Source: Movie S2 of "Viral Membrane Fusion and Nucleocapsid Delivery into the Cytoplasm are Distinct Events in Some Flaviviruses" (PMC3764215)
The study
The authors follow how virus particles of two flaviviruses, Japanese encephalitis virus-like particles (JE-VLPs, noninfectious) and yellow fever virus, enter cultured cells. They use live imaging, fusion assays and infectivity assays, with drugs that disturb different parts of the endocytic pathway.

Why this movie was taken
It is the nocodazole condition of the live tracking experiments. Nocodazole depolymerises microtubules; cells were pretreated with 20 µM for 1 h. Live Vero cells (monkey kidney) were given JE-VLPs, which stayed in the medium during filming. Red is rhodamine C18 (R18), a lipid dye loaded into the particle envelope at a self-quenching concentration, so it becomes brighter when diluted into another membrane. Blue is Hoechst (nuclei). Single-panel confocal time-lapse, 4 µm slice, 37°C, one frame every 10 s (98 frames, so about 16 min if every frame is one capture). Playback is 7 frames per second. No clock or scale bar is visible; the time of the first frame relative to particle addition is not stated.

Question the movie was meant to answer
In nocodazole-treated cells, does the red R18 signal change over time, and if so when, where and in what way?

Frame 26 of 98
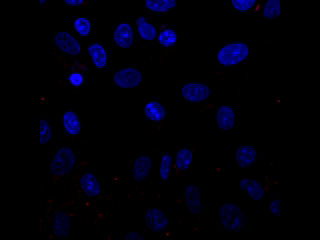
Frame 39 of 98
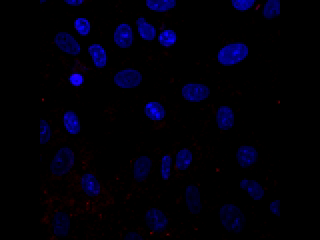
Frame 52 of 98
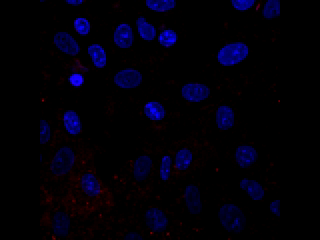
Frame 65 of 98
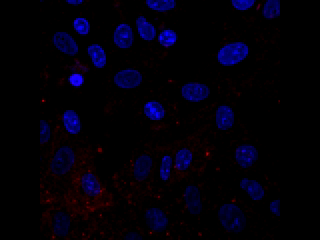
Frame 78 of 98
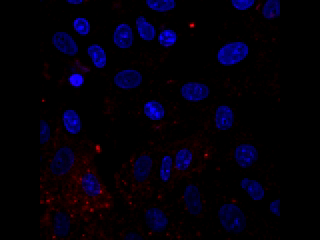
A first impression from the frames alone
R18 haze appears before bright puncta, and no flashes of single particles are seen. In the frames, the lower-left cytoplasm first gains a fine, weak mottling (about frames 25-39). Distinct bright puncta stand out only later (from about frame 50) and then multiply. The spots already there do not brighten first. If single particles fused one by one in endosomes, local flashes would be expected first and spread of lipid to other membranes later. Haze first suggests another route. Dye may enter the cell surface or other membranes by transfer or hemifusion and then be collected into endosomes by ordinary membrane uptake. Alternatively, many sub-resolution fusion events may each be too weak to see singly. This order bears directly on whether the R18 rise can be scored as fusion.

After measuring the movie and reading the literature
Viral dye haze and bright dots rise together
In one movie of drug-treated monkey cells given dye-loaded virus-like particles, a faint red haze is detected before many bright dots, but in both cell areas measured a simulation in which haze and dots brighten together gives as long a delay, and about ten dots do appear abruptly, so the order of appearance does not show how the dye got in.

First, what cannot be tested. This is one compressed, black-clipped movie, and no pH-blocked or fusion-dead condition was filmed. How the dye enters is therefore untested.

R18 is a lipid dye in the particle envelope. If particles fuse one by one, spots should light up first. The first reader saw haze first, dots later and no flashes, and proposed another route.

The haze is real, in a drift-free field, from about frame 25 in the lower-left cells. Dots pass baseline later, by 6-7 frames there and 11-16 frames in the centre cells.

That order does not require two steps. I simulated a movie in which the final picture simply brightens with the measured mean. In both areas its lag was as long or longer (9.5-11 and 15.5-26 frames). A faint signal over many pixels is found before sparse dots that must pass a threshold. One measurement goes against this: in the lower-left cells the brightest dots sharpen late (half-rise 71, null 65-68). The centre cells do the opposite.

'No flashes' fails: 11-12 of 48 late spots appear mainly in one step, where noisy ramps give 1.6 on average and 5 at most. Some look like arrivals; at 10 s per frame landing and dequenching are not separable. The reader was right that spots already present did not brighten first: 1 of 19 did.

Neither other movie repeats the order. Untreated cells gain haze and dots in the same frames, within 0-60 s of a jump that is probably particle addition, with peripheral staining; the paper gives about 250 s for first fusion. This favours some surface transfer. Against it, field R18 stays nearly flat with chloroquine and with an E-binding antibody fragment, and the nocodazole cells have no rim. I leave the dye source near even, slightly favouring fusion or hemifusion.

The paper's Fig 3B plots steps followed by a climb, credited to vesicle fusion. For 19 early spots, late change is mostly local haze: after subtraction the relation disappears (rho 0.79 to 0.21). Yet many other dots climb well above their haze, so this is only a caution about local background.

That viral lipid can mix at the cell surface without full fusion (PMC3297528), and that R18 and similar dyes move without vesicles or fusion, is known. What remains new is a description of this one movie.

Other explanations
1) On the order. Real sequence, haze then collection into dots: about 15%. For: late sharpening in 1 of 2 areas. Against: null lag as long in 2 of 2; no lag in S1; centre cells do not sharpen. Focus, bleaching, gain or coding artefact making the haze itself: <10%. Against: no drift, haze is cell-specific (top field median stays 0).
2) On the dye source (a separate question; cannot be settled here).
A) pH- and E-dependent fusion/hemifusion too weak to see singly, about 55%. For: whole-field R18 nearly flat with chloroquine and with scFv11-VLPs. Against: visible particles did not brighten as haze began, 1 of 19; S1 staining at frames 6-12 (0-60 s after the jump) precedes the about 250 s the paper gives for first fusion, though the start time is inferred from the jump.
B) non-fusion R18 transfer or free R18, about 45%. For: S1 timing and peripheral staining (21.8 at 4.5-7 px from the edge, 9.2 at 14-20 px); dye added before the gradient; R18 moves from plasma membrane to ER without vesicles. Against: the two flat field controls; no rim in the nocodazole movie, where red rises inward (1.7 to 5.9); purified VLPs are monodisperse by light scattering (unlabelled-dye micelles not assessed).

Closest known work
Nearest opened: PMC3297528 (passages): single HIV-1 pseudoviruses, lipid dye DiD and a content marker; viral lipid mixes at the plasma membrane (dye vanishes by dilution) without full fusion, faster than endosomal content release. Same: lipid spread at the surface need not be fusion with delivery. Differs: HIV, discrete particles, no cell haze, no nocodazole.
PMC12967523 (passages): R18 goes from plasma membrane to ER by nonvesicular transfer. Differs: free dye, no virus.
PMC5699187 (passages): lipophilic dyes reach cells without vesicles. Differs: extracellular vesicles.
PMC4635454 (passages): R18 JE-VLPs step then decay on artificial membrane; no significant fusion with plasma-membrane-like liposomes.
PMC2592694 (passages): DiD dengue, first fusions at 5 min, mostly late endosomes.
PMC4667933 (passages): bulk R18 dequenching.
Left as new: only the movie-level description for this dataset (haze and dots growing together) and the local-background caution.

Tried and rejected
Red exclusion from nuclei as evidence for internal membrane: rejected, chroma-coding rings around blue nuclei. Wavefront from a source: patchy by cell, lower-left earliest. S3 as no-haze control: rejected, clipped. Raw spot-haze correlation as evidence of a haze-driven climb: weakened, it is partly built in because the spot includes the haze; the net test was run. S1 raw correlation is weaker (0.47, n=59); its net version was not run. One null script gave no output, replaced by checks. Fig 3B particles were not matched to the movie. Searches for non-fusion R18 transfer by viruses found no direct haze-then-dots report.

